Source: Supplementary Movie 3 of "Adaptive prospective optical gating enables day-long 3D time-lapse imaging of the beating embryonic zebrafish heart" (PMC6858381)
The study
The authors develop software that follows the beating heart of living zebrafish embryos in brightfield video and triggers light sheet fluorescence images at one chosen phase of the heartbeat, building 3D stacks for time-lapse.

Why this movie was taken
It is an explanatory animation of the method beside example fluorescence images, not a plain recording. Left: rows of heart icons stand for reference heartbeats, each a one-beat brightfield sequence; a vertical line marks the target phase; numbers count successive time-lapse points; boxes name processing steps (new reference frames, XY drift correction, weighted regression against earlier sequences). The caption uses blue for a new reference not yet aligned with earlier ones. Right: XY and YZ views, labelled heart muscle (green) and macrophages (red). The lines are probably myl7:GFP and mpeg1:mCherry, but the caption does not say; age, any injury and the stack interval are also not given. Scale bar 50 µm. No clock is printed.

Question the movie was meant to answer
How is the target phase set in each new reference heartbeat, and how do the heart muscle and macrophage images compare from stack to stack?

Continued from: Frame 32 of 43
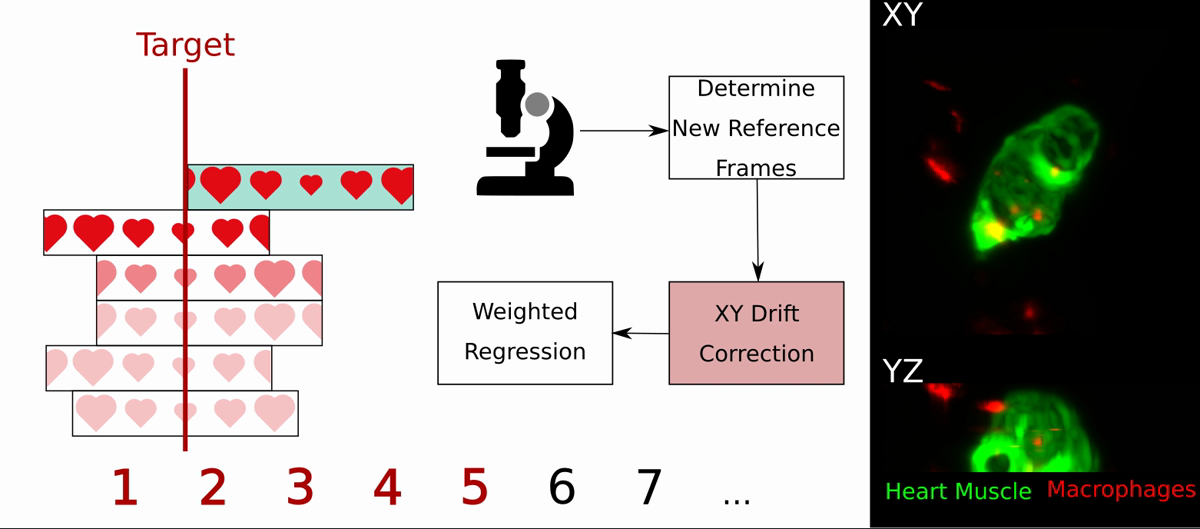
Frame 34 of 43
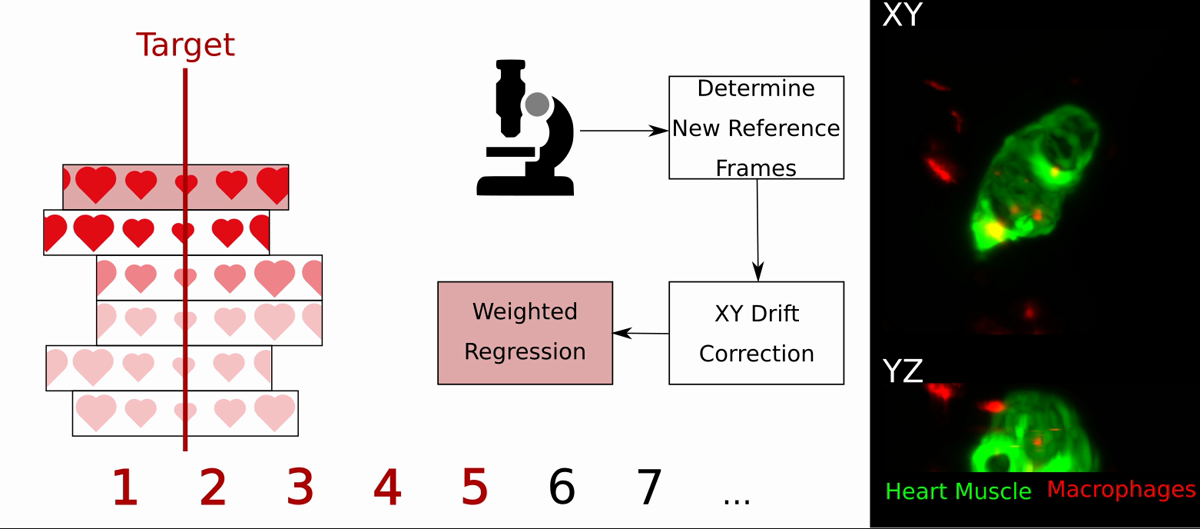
The sixth beat now has its most contracted heart on the target, so the next stack can be triggered at the established contraction phase despite a reference recorded almost half a cycle out. The regression step becomes active before the whole beat shifts by just over half a cycle, with its order and length unchanged and five earlier beats available for comparison.

The recording's two ends fall within the relaxed, filled heart, leaving the run into contraction and back to filling unbroken around the target. That probably helps prediction: a trigger takes time, so earlier systems of this kind extrapolate the phase about 20 ms ahead, with errors that grow when the beat is variable (PMC4263077). The software must likewise anticipate the target from the wall motion before it, which works best while the pacemaker stays regular.

Myocardium and macrophages remain the time point 5 stack, so this alignment is untested.

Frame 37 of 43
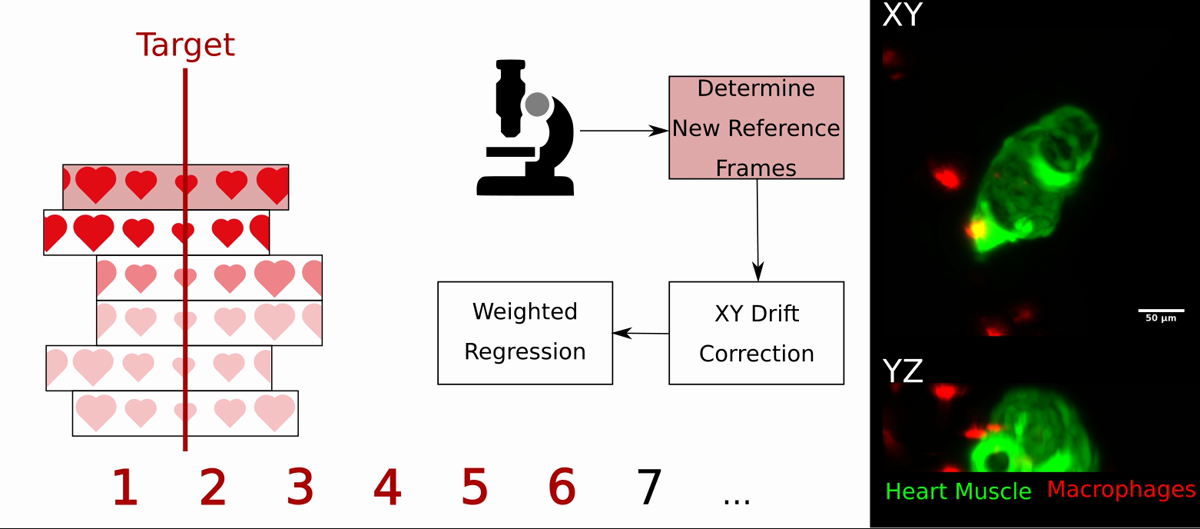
The heart muscle keeps its form in a sixth stack while macrophages redistribute, passing the sensitive check set by the near-opposite sixth beat. At time point 6 the outer wall, junctional band and both compartments almost match time point 5. A half-cycle error would probably have swapped which chamber was contracted, so gross misalignment is unlikely, though fine errors remain possible. The whole heart does sit slightly shallower in the stack, by roughly 5 µm since time point 1, a drift in depth that sideways correction would not remove.

At the larger compartment's tip, macrophage signal now straddles the outer edge, roughly 20 µm from its last position in XY. YZ places it deeper than before and just outside the muscle's margin. If this is the same cell, it has crawled down around the outside of the tip rather than entering the wall. The second macrophage apparently on that margin in YZ is not near the heart: it matches one about 80 µm beyond the tip in XY. The macrophage beside the heart is now compact rather than elongated, perhaps pausing or turning.

The larger spots inside the larger compartment and the one on the junctional band are gone, and their thin YZ streaks with them, as expected of cells passing in the blood; two tiny specks stay in place. A seventh reference is being determined; none is drawn yet.

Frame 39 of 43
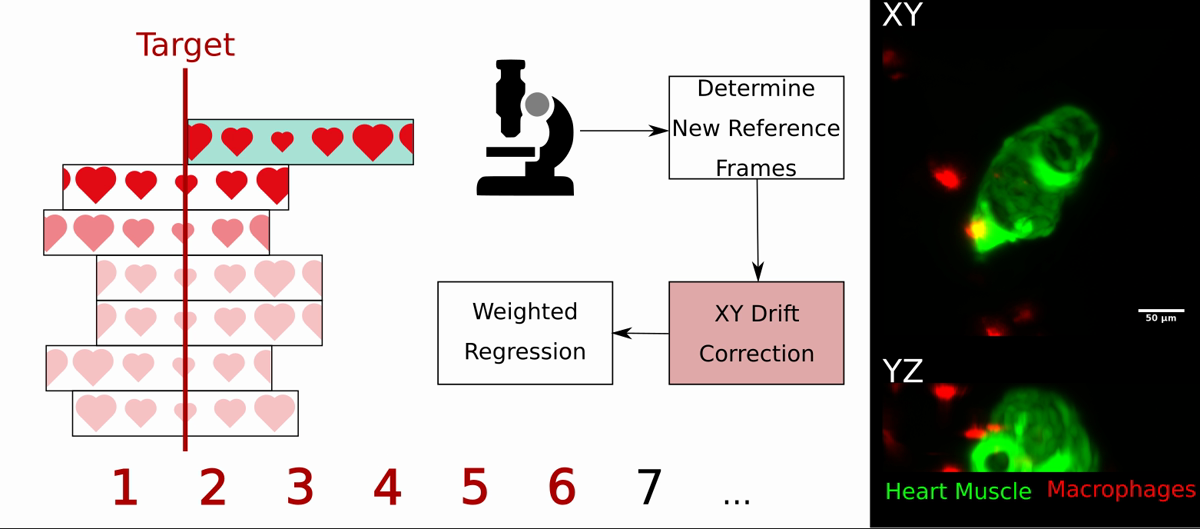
The heart supplies a seventh reference beat, again out of step with the aligned ones: its first frame, a large, relaxed heart about to contract, sits at the target, and full contraction falls roughly two fifths of a cycle later. That is close to the fourth beat's starting offset, but the likeness probably reflects when recording began rather than a retained rhythm. At two to three beats a second, even ten minutes would span over a thousand beats, and a rate error of only 0.1% would accumulate to about a whole cycle. Phase therefore has to be recovered from wall shape, not predicted by counting time.

Drift correction is now active and leaves the offset unchanged. The four oldest beats look equally faint, again supporting a levelling of their weight, while the two latest remain stronger.

Myocardium and macrophages are the held stack from time point 6, so the outward position of the macrophage at the larger compartment's tip remains a single observation.

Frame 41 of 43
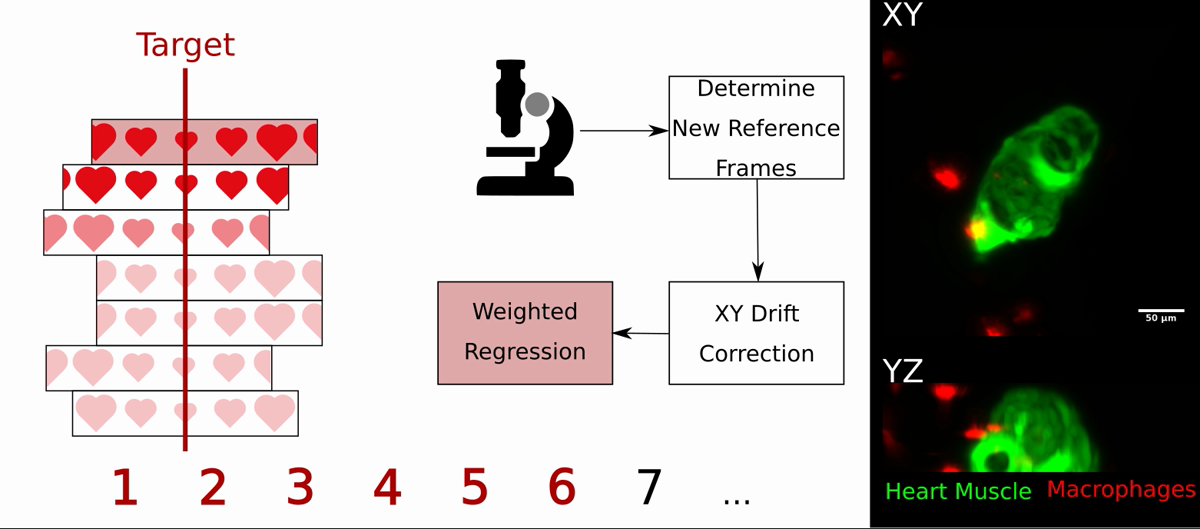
The seventh beat now has its most contracted heart on the target, so the next stack can be triggered at the contraction phase used for the first six. The regression step becomes active while the beat is still out of place. The whole beat then shifts by about two fifths of a cycle, its order and length unchanged, with six earlier beats to fit against.

All seven beats now agree at one moment, but a single shift assumes that the chambers keep their relative timing. As an embryonic heart matures, the conduction delay between atrium and ventricle can change. If it did here, no shift could match both chambers exactly, and "the same phase" would become a compromise. Favouring recent beats probably lets the reference follow such slow changes, while the faint older ones limit cumulative drift.

The myocardium and macrophages remain the held time point 6 stack, so this alignment is untested and no further migration is shown.

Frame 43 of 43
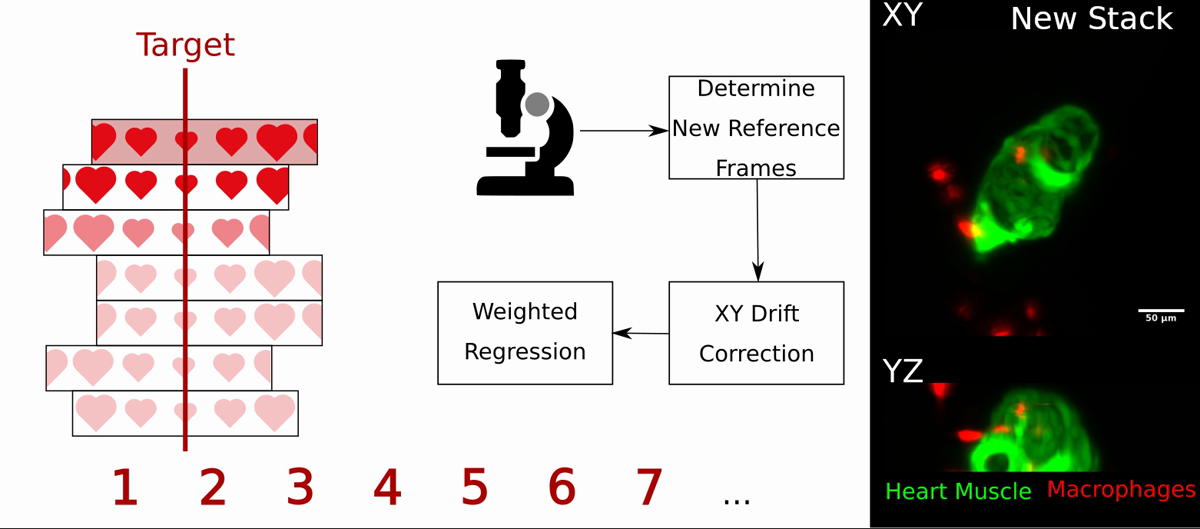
The heart muscle keeps its form in a seventh stack while macrophages redistribute around and across it, so the seventh beat passes its test. At time point 7 the outer wall, junctional band and both compartments closely match time point 6. Seven matching stacks from beats recorded at different phases make gross misalignment unlikely, and the little-changed muscle suggests slow growth or a short series.

Macrophage signal at the larger compartment's tip stays at the outer edge, about 8 µm farther out and stretched outward, and lies clear of the muscle in YZ, which strengthens the case for a macrophage on the surface. Beside the heart, two spots lie where one compact macrophage was: another cell may have arrived, or one may have stretched or divided.

A new spot appears between the compartments near the junctional band, with a fainter one beside it. Both match signals inside the heart's outline in YZ at different depths, and both span several planes, so they are probably whole cells lingering on, in or inside the wall rather than flashing past. Projection still cannot say which. Steady muscle makes these changes probably real movement. Macrophages on uninjured larval ventricles average about 2.4 µm per minute (PMC7604347), so the largest steps here would need many minutes if each joins positions of one cell; without an interval or tracks, neither speed nor purpose can be judged.

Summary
The embryonic heart repeats nearly the same sequence of wall shapes each beat, so a stack gathered over many beats makes sense only if every plane catches the same moment of contraction. No clock is printed, so times are frame numbers. At frame 1 one reference beat carries the target, drawn at the most contracted heart. Six later beats, each starting at an arbitrary phase, are drift-corrected and then shifted onto the target by regression against earlier beats (second beat by frame 7, third by 13, fourth by 20, fifth by 27, sixth by 34, seventh by 41). Older beats fade to about half, then a constant quarter of full strength, probably keeping small weights that limit cumulative phase drift.

New stacks appear at frames 8, 15, 22, 29, 36 and 43. The myocardium keeps its outer wall, two compartments and bright junctional band throughout, within a micrometre or two in XY, while the heart drifts about 5 µm shallower by frame 36. The macrophages, mobile phagocytes, redistribute around it each time, probably by crawling. XY and YZ share one axis, so cells can be matched between them; several that seem embedded in muscle in YZ lie well outside it. No individual can be followed with certainty.

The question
The movie answers partly. It shows clearly, but only as a diagram, how phase is set: each new beat is recorded, drift-corrected without changing its phase offset, then shifted against weighted earlier beats until its contracted heart meets the target (frames 18–20, 25–27, 32–34, 39–41). The images show near-constant muscle and changing macrophages across seven stacks, as expected if phase was held; the stack at frame 36 follows a nearly opposite starting phase. A visible failure is possible: in an injured heart from the same study (Supplementary Movie 7, about 1 h 6 min) one stack shows abruptly altered muscle, probably caught at the wrong phase, then recovers. Fine or constant errors cannot be excluded, because this movie has no brightfield, unaligned control or measurement. Supplementary Movie 2 supplies the control: its caption says gating without realignment loses phase-lock. The icons do not establish the real target phase.

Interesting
First, one large macrophage may approach and then circle the larger compartment's bright tip. The nearest large signal lies well beyond the tip at frame 1, just off it at frame 16, over it from frame 23 and at its outer edge at frames 37 and 43. From frame 30 YZ shows it clear of the muscle, so it is probably on the outer surface. The surface position is fairly sure, identity less so because steps reach tens of micrometres. Patrolling, local attraction or undisclosed injury could explain it, but uninjured larvae also carry about two macrophages on the ventricle (PMC7604347). Short-interval tracking, with uninjured and locally injured hearts compared, would test this.

Second, some signals over the heart are about 10 µm wide but only about 2 µm deep and vanish by the next stack (frames 1, 30). They are probably blood-borne cells caught in one plane; a similar thin signal outside the heart at frame 1 could be in a vessel or an artefact. Others spanning many planes (frames 23, 43) are better candidates for cells on or in the wall. Confidence is moderate for the distinction, low for location. An endocardial marker and repeated imaging of single planes would separate these.

Third, the junctional band and tip stay brighter than neighbouring muscle, and similar bright regions appear in the injured heart of Supplementary Movie 7. They may contain thicker or more overlapping myocardium, or express more reporter; the display saturates there. The pattern is clear, the cause uncertain. A nuclear cardiomyocyte marker, membrane label and matched stacks at several phases would distinguish cell density and contraction from expression.

